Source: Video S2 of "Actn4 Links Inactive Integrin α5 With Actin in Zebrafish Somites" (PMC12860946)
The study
The authors use mass spectrometry to compare proteins associated with active and inactive forms of Integrin α5 (Itgα5), a fibronectin receptor, in zebrafish embryos. They then image selected candidate partners in living embryos while somites, the segmented blocks of mesoderm, form their boundaries.

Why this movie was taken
To follow Itgα5 together with one candidate, Paxillin a (Pxna), a scaffold protein known from focal adhesions. Embryos were injected with mRNA at the one-cell stage and mounted at the 12 to 14 somite stage, dorsal side towards the cover glass, at about 22 °C. Green is Itgα5-GFP (wild-type form); magenta is Pxna-RFP; pixels with both appear white. Single merged confocal panel (63× oil objective, deconvolved). Images were taken every 3 min; no clock is printed. The file has 225 frames but only about 24 distinct images, so many are repeats. Scale bar 20 µm.

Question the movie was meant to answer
Where are Itgα5 and Pxna in the somite tissue, and how do their distributions relate to each other over time?

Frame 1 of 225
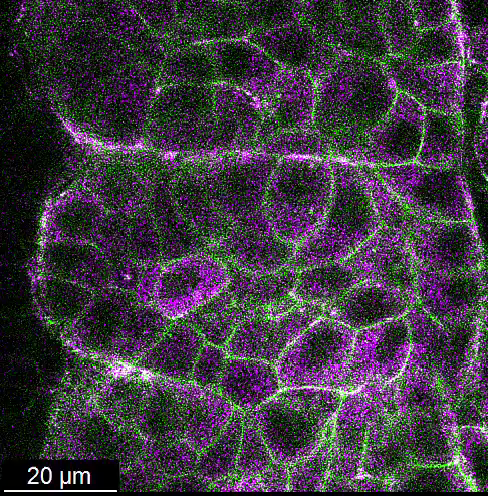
Zebrafish paraxial mesoderm is dividing into somites, blocks of cells separated by boundaries where integrin grips a fibronectin matrix. From other work, Itgα5 (paired with β1) binds and helps assemble fibronectin on boundary cells. Ligand-bound, clustered integrin then recruits adaptors such as paxillin to its cytoplasmic side, linking matrix to actin. Inside the somite, Itgα5 is thought to sit on cell membranes largely inactive. The movie asks whether Pxna follows Itgα5 everywhere or only where adhesions form; Itgα5-GFP reports total receptor, not its active form.

One whole somite lies between parts of two neighbours, and segmentation here is already well under way. Itgα5 and Pxna overlap most strongly along the somite's borders: the nearly straight furrow on one side, the rounded free edge (probably lateral), and a bright patch where that edge meets the other furrow. That second furrow becomes a zigzag of cell outlines toward the midline, so it may be the younger boundary. Interior cells carry Itgα5 in thin cortical outlines, some with Pxna too, while most of their Pxna is diffuse in cytoplasm around dark, probable nuclei. One interior cell is far richer in Pxna, probably from uneven inheritance of injected mRNA.

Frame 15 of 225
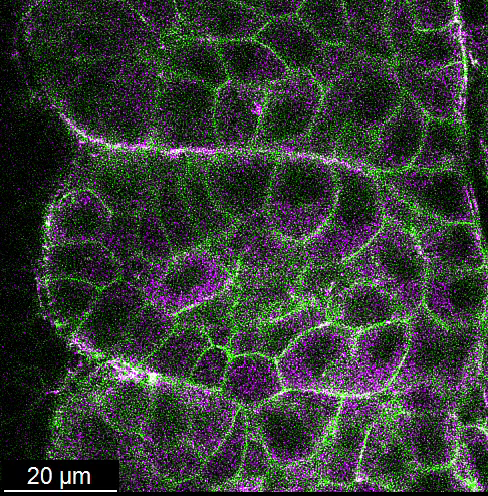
The younger, zigzag furrow straightens on its medial side in a single 3 min step. Two adjoining cells of the central somite had met the next somite along an edge whose medial end turned up around the outer cell. That end now swings into line, so the edge strays from straight by about 0.5 µm instead of 1.6 µm over roughly 15 to 17 µm. Tension along a matrix-anchored interface could do this, though one step cannot exclude a focal shift. Elsewhere the boundary adhesions hold: Itgα5 and Pxna still coincide along the straight furrow, the lateral edge and the bright corner patch, as expected if matrix-bound integrin anchors a stable Pxna pool.

Inside the tissue, Itgα5 outlines stand out while Pxna falls by about a fifth, in dark nuclear areas as well as cytoplasm and in the Pxna-rich cell too. So even a drop, with Itgα5 undiminished, points to a change in imaging brightness or optical plane rather than Pxna moving from cytoplasm to adhesions.

In the neighbouring somite, a curved interior contact loses most of its Pxna overlap but keeps one bright spot, so interior co-labelling is patchier than at the border.

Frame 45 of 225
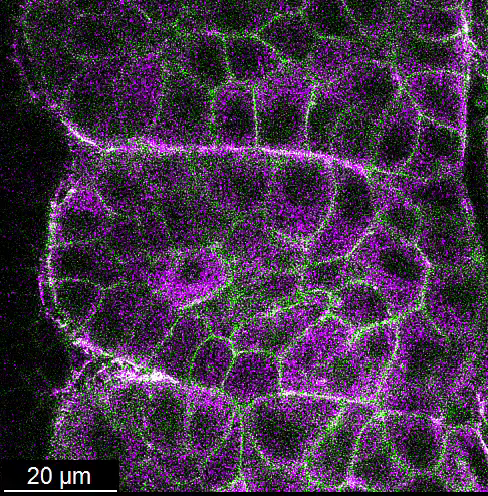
The younger furrow's medial stretch holds its new straightness over two 3 min steps. The medial pair of cells meets the next somite along about 17 µm of nearly straight edge rich in both Itgα5 and Pxna, with a sharper corner at its medial end. Tension resisted by matrix-bound integrin could keep it flat, though the movie measures no force. At the lateral end of this furrow, the bright patch opens into the facing edges of two somites with fine strands between them, perhaps cell processes left as the edges round apart, or simply a different plane. Across the older furrow, two neighbouring contacts straighten and stand nearly perpendicular to it, consistent with cells becoming columnar as border cells epithelialise.

Overlap also strengthens away from the furrows, along a contact on the medial side of the somite, so co-enrichment is not confined to them. The bright spot on the neighbour's contact is gone, suggesting it was transient.

Cytoplasmic Pxna rises again nearly everywhere, which argues against bleaching as the main cause of the earlier drop. The Pxna-rich cell's smaller nuclear profile suggests focal drift, which may exaggerate some shape changes.

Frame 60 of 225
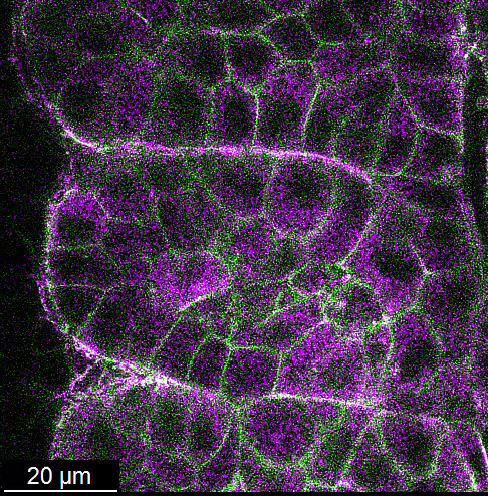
The younger boundary is joining up by segments over one 3 min step. Its straight medial stretch keeps strong Itgα5 and Pxna overlap, and the sharp corner at its medial end softens into a fainter, more continuous border. A notch between this stretch and the lateral part persists, so alignment is still incomplete. At the lateral corner, the edges of the two somites stand slightly further apart with the fine strands still bridging them, which fits cell processes spanning a widening cleft, though a plane change could look similar.

Medial interior contacts do not behave like the furrows. The co-labelled medial contact fades along much of its length, leaving bright spots near cell corners, while a small cell profile appears nearby. This could be rearrangement, but the Pxna-rich cell has lost its nuclear profile, so focal drift is likely.

Beside the older furrow, the two upright contacts stay within about 15° of perpendicular, with only slight bowing, so the columnar arrangement of these border cells holds.

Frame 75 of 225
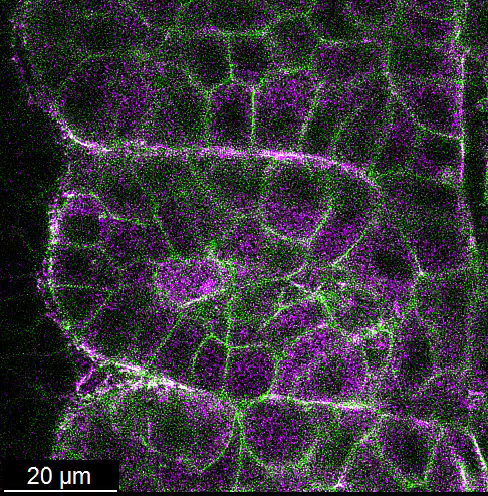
The boundaries hold their Itgα5–Pxna adhesions while the contacts between cells keep changing, over one 3 min step. The older furrow barely moves. Along the younger one, the straight medial stretch stays strongly co-labelled, but the border beyond its medial end remains faint and patchy and the notch persists, so this boundary has not visibly advanced.

Beside the older furrow, one upright cell–cell contact carries as much Itgα5 as the furrow itself, about 2.5 times the tissue median in both. Its Pxna is only about 1.3 times the median, against about 2.7 at the furrow, and slightly lower than one step ago. The receptor can therefore line a membrane without matching Pxna, as expected if paxillin gathers mainly where integrin is engaged and clustered, though GFP cannot show activation. The next contact leans over.

In the medial interior, the small cell profile has gone and contacts converge at a co-labelled corner near its former position. Neighbours may have exchanged, but the profile's brief appearance fits a cell tip crossing the optical plane better. At the lateral corner, the strands now outline a small loop around a darker gap between the somites, probably cell processes or a small cell.

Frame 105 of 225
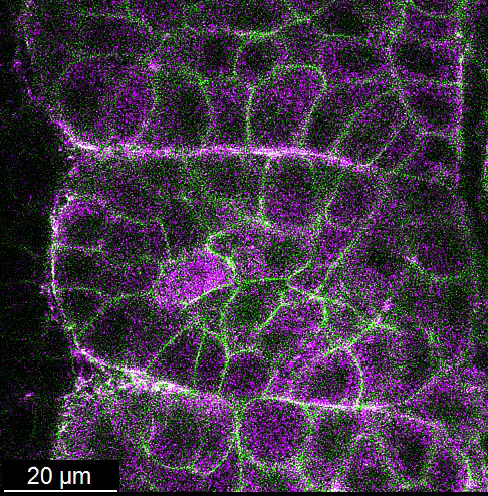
The boundaries keep their adhesions while cells along them reorganise, over two 3 min steps. On the younger furrow, Itgα5 and Pxna stay concentrated along the straight medial stretch, and a cell resting on it now has a clear, bowed medial side that joins the furrow at a co-labelled corner. The notch remains, still linked mainly by faint Itgα5, so the gap has not closed.

Beside the older furrow, the upright, Itgα5-dominated contact stays straight and now forms one side of a tall cell whose dome-shaped top has become clear and whose base sits on the boundary. Its other side leans by about 30°. A persistent upright wall favours epithelialisation, though a plane shift could have brought the dome into view.

Near the Pxna-rich cell, interior contacts sharpen with strong Itgα5 and little matching Pxna, strengthening the idea that receptor at a membrane is not enough to concentrate paxillin. The small loop between the somites gives way to a finer mesh, favouring processes or a passing cell tip over a stable small cell.

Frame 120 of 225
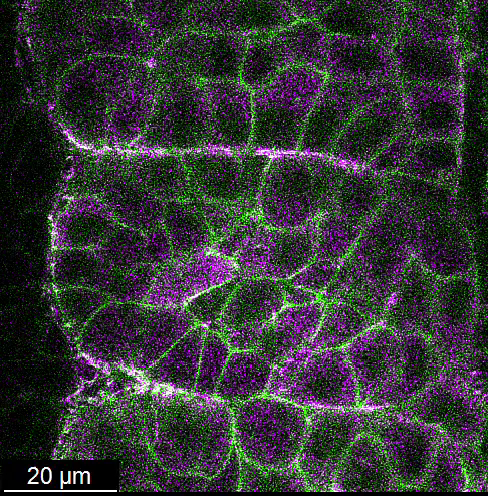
The older boundary is holding steady while the younger one stays uneven, over one 3 min step. In the younger furrow, the notch now reads as the rounded end of one cell in the next somite, whose sides are clearly lined by Itgα5. A thin Itgα5 arc with less Pxna spans that end, while Pxna overlap is strongest on the flatter stretches to either side. This cell's roof was part of the co-labelled straight stretch in earlier images and has since shortened, from about 14 µm to 12 µm over the last 9 min. So its Pxna has probably thinned as the cell rounded up, rather than not yet arrived, though an oblique membrane would also look weak.

At the older furrow, the dome-topped cell keeps its base on the boundary, so it was not a one-frame profile.

Interior Itgα5 contacts sharpen and a short one now links two corners medially, but Pxna dims broadly again, so an imaging or plane shift could explain this. On the Pxna-rich cell's underside, Pxna brightens at the lateral end until it exceeds the cell's own cytoplasm. That makes real recruitment there likelier than mere spill from its abundant Pxna.

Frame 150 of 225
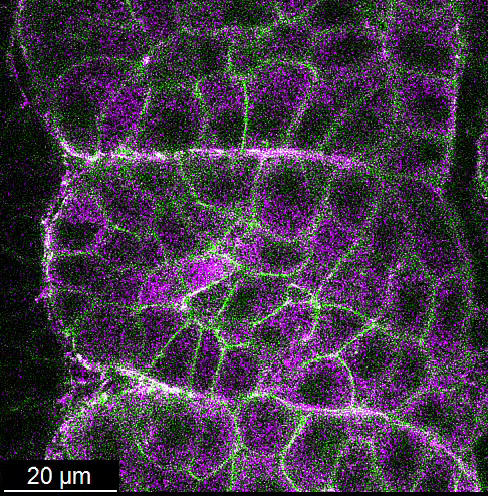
The younger boundary strengthens beyond its straight medial stretch over two 3 min steps. The faint, patchy border there becomes a continuous arc that curves around the medial side of the next somite, chiefly by gaining Itgα5, while its Pxna stays about twice the tissue median. Cells there may be engaging matrix as that somite rounds off, but a plane shift could also expose an existing border, particularly since the older furrow's fine medial extension fades meanwhile.

The notch cell still bulges into the central somite, and its boundary face has not gained paxillin. Pxna on its rounded end looks brighter only because Pxna rises across the whole field; relative to the tissue it is unchanged. At the lateral corner, the mesh condenses against the two somite edges.

On the older furrow, more upright Itgα5 contacts sharpen beside the dome-topped cell, supporting a row of elongated cells and the earlier epithelialisation reading.

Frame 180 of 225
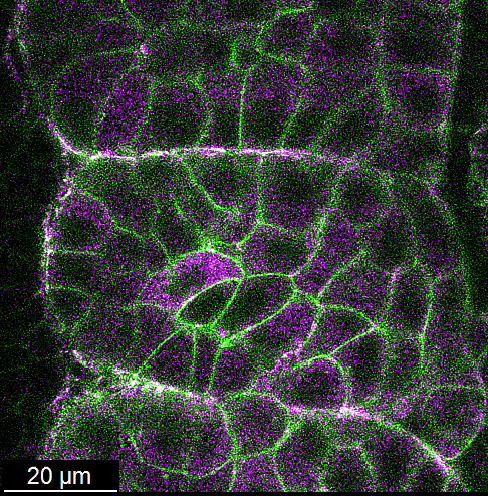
The younger boundary completes its medial reach over two 3 min steps. The arc around the next somite brightens in both Itgα5 and Pxna and now meets the medial edge of the tissue, where a dark indentation opens beside it. A rounded cell outlined mainly by Itgα5 lies between the arc and that edge. This favours a real adhesive border over a passing plane effect, with the somites' medial corners probably rounding off, though an existing border coming into focus is still possible. The notch cell still bulges, and Pxna on its rounded end remains weaker than on the stretch beside it.

In the interior, two cells beneath the Pxna-rich cell become smooth and fully outlined. The lower edge of one now runs unbroken to a bright Itgα5-rich corner, replacing the short contact there. Most of this outline has little Pxna, whereas a nearby medial contact keeps Pxna-rich patches. Interior contacts therefore differ from one another. The Pxna-rich cell's nuclear profile returns as cytoplasmic Pxna dims, so a plane change may explain much of this interior remodelling.

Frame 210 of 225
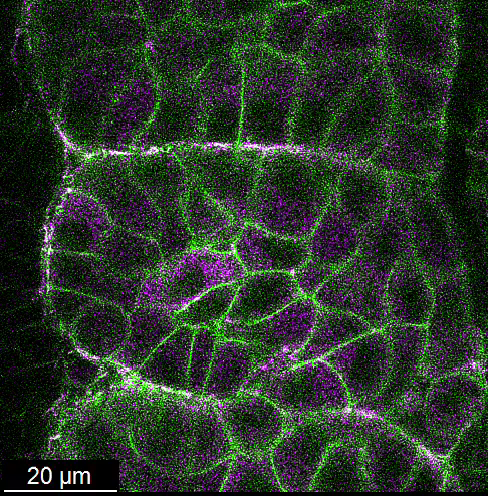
The somite keeps its bounding adhesions while interior cells fit together differently, over two 3 min steps. The younger boundary's medial arc persists with Itgα5 and Pxna, supporting a real border. The lateral half of the neighbouring straight stretch, however, loses much of its overlap, its Pxna falling from about 3 to 2 times the tissue median, while the signal at and beyond the corner of the cell resting on it stays near 3.5 to 4. Adhesions here may be shifting medially rather than only building up, though a tilting membrane could also fade.

That cell's rounded top flattens against a contact that lengthens laterally, so neighbours are probably packing more closely. A medial continuation of this contact also reappears, but it was visible 9 min earlier, so that part is probably focal. Beneath the Pxna-rich cell, the contact that ran unbroken to a bright Itgα5 corner now stops short of it, and another short contact appears below. That junction may be rearranging, but it was not a settled one.

The Pxna-rich cell's underside stays co-labelled, with Pxna clearly above its cytoplasm. Cytoplasmic Pxna dims and an upright contact below the older furrow blurs, so focal drift may contribute.

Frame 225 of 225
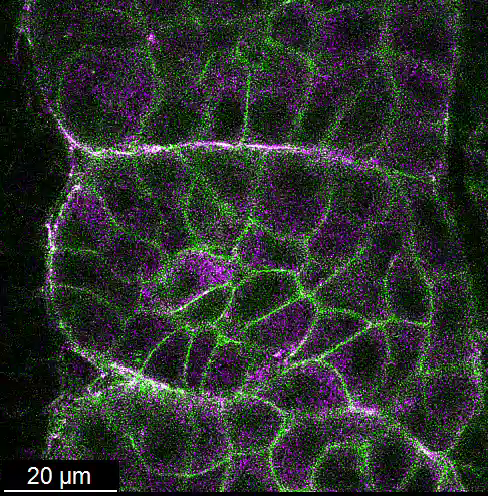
The older furrow keeps its adhesion line and regains continuity over one 3 min step. Its lateral part, patchy in the previous image, is again a nearly unbroken Itgα5–Pxna line, so that patchiness was probably momentary or focal. Its fine medial extension is clearer and reaches the somite's edge, which makes the earlier fading look focal rather than disassembly. Where this furrow meets the lateral edge, small loops give way to a narrow, Pxna-rich strand, perhaps processes drawn together or simply a different plane.

The younger boundary does not finish aligning: the notch cell still bulges, its rounded end richer in Itgα5 than Pxna, while patches of overlap persist on the medial stretch and arc. Beneath the Pxna-rich cell, the short contact and bright Itgα5 corner persist, making the altered junction more credible, though its neighbours still shift.

Across the movie, Pxna accompanies Itgα5 most consistently at somite borders and only selectively inside. The older furrow also becomes more enriched: its Pxna, relative to the cells beside it, ends roughly 1.4 times higher than at the start, and its Itgα5 about 1.3 times. That is consistent with paxillin gathering where receptor is matrix-engaged.

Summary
Somites are separated by boundaries where, from other work, Itgα5 grips fibronectin and recruits adaptors such as paxillin to link matrix to actin. The file holds 16 distinct images, so at 3 min spacing the movie spans about 45 min. The older furrow and the central somite's lateral edge keep combined Itgα5–Pxna signal throughout, and the older furrow becomes more enriched in both relative to the cells beside it. Upright contacts stand beside it by about 6 min and one persists to the end, consistent with epithelialisation.

The younger boundary changes more. Its medial stretch straightens within the first 3 min and stays co-labelled. Its lateral end opens into two somite edges bridged by fine strands by about 9 min (frame 45). A faint border beyond the medial stretch becomes a continuous arc by about 30 min (frame 150) and meets the medial tissue edge beside a dark indentation by about 36 min (frame 180). Alignment remains incomplete, because one cell of the next somite rounds up and still bulges into the central somite at the end. Interior contacts change repeatedly and become sharply outlined by Itgα5, probably partly through focal drift. Diffuse Pxna rises and falls across the whole field and ends lower, while the older furrow's Pxna does not fall, so uniform bleaching alone does not explain the drop.

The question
Itgα5 lines both somite borders and interior cell membranes. Pxna is diffuse in cytoplasm and concentrates with Itgα5 mainly at borders, with selective overlap on some interior contacts. An upright interior contact can carry as much Itgα5 as the older furrow with about half its Pxna (frame 75). Border overlap is present from frame 1 and lasts to the end. At the older furrow, Pxna relative to flanking cells rises roughly 1.4-fold and Itgα5 about 1.3-fold. Along the younger boundary, Pxna builds on the medial arc but falls on the lateral half of the straight stretch (frames 180–225).

The movie answers the location question fairly clearly but the relationship over time only partly. Drifting focus, changing Pxna brightness and a merged, partly saturated display limit it. Overlap does not prove binding, and Itgα5-GFP does not distinguish active from inactive receptor.

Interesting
First, the bulging cell's roof begins as part of the co-labelled straight stretch, then shortens from about 16 µm to 10 µm and carries somewhat less Pxna, while its Itgα5 changes little until late. Losing adhesion may let the cell round up, rounding up may thin the adhesion, or the membrane may tilt. Confidence is low to moderate. Three-dimensional imaging with fibronectin and actin markers, plus laser cuts to estimate tension, would test this.

Second, strongly Itgα5-lined contacts beneath the Pxna-rich cell mostly lack matching Pxna, whereas a nearby medial contact has Pxna-rich patches (frames 180 and 225). Interior receptor may exist in different states; other work finds Cadherin 2 on adjacent cells holding Itgα5 inactive in the mesenchyme [PMC12633790]. I am fairly sure of the difference but not its cause. Ratio imaging in fibronectin-deficient embryos and with activation-state Itgα5 mutants could separate these.

Third, the Pxna-rich cell's underside looks co-labelled early, but at frames 60 and 105 its Pxna only matches the cell's own cytoplasm. At frames 180, 210 and 225 it rises clearly above it, by about a third or more. Paxillin may be recruited there late, and abundant Pxna alone can mimic overlap. Confidence is low, with only one cell. Mosaic expression at graded doses, measured against a membrane marker, would test it.

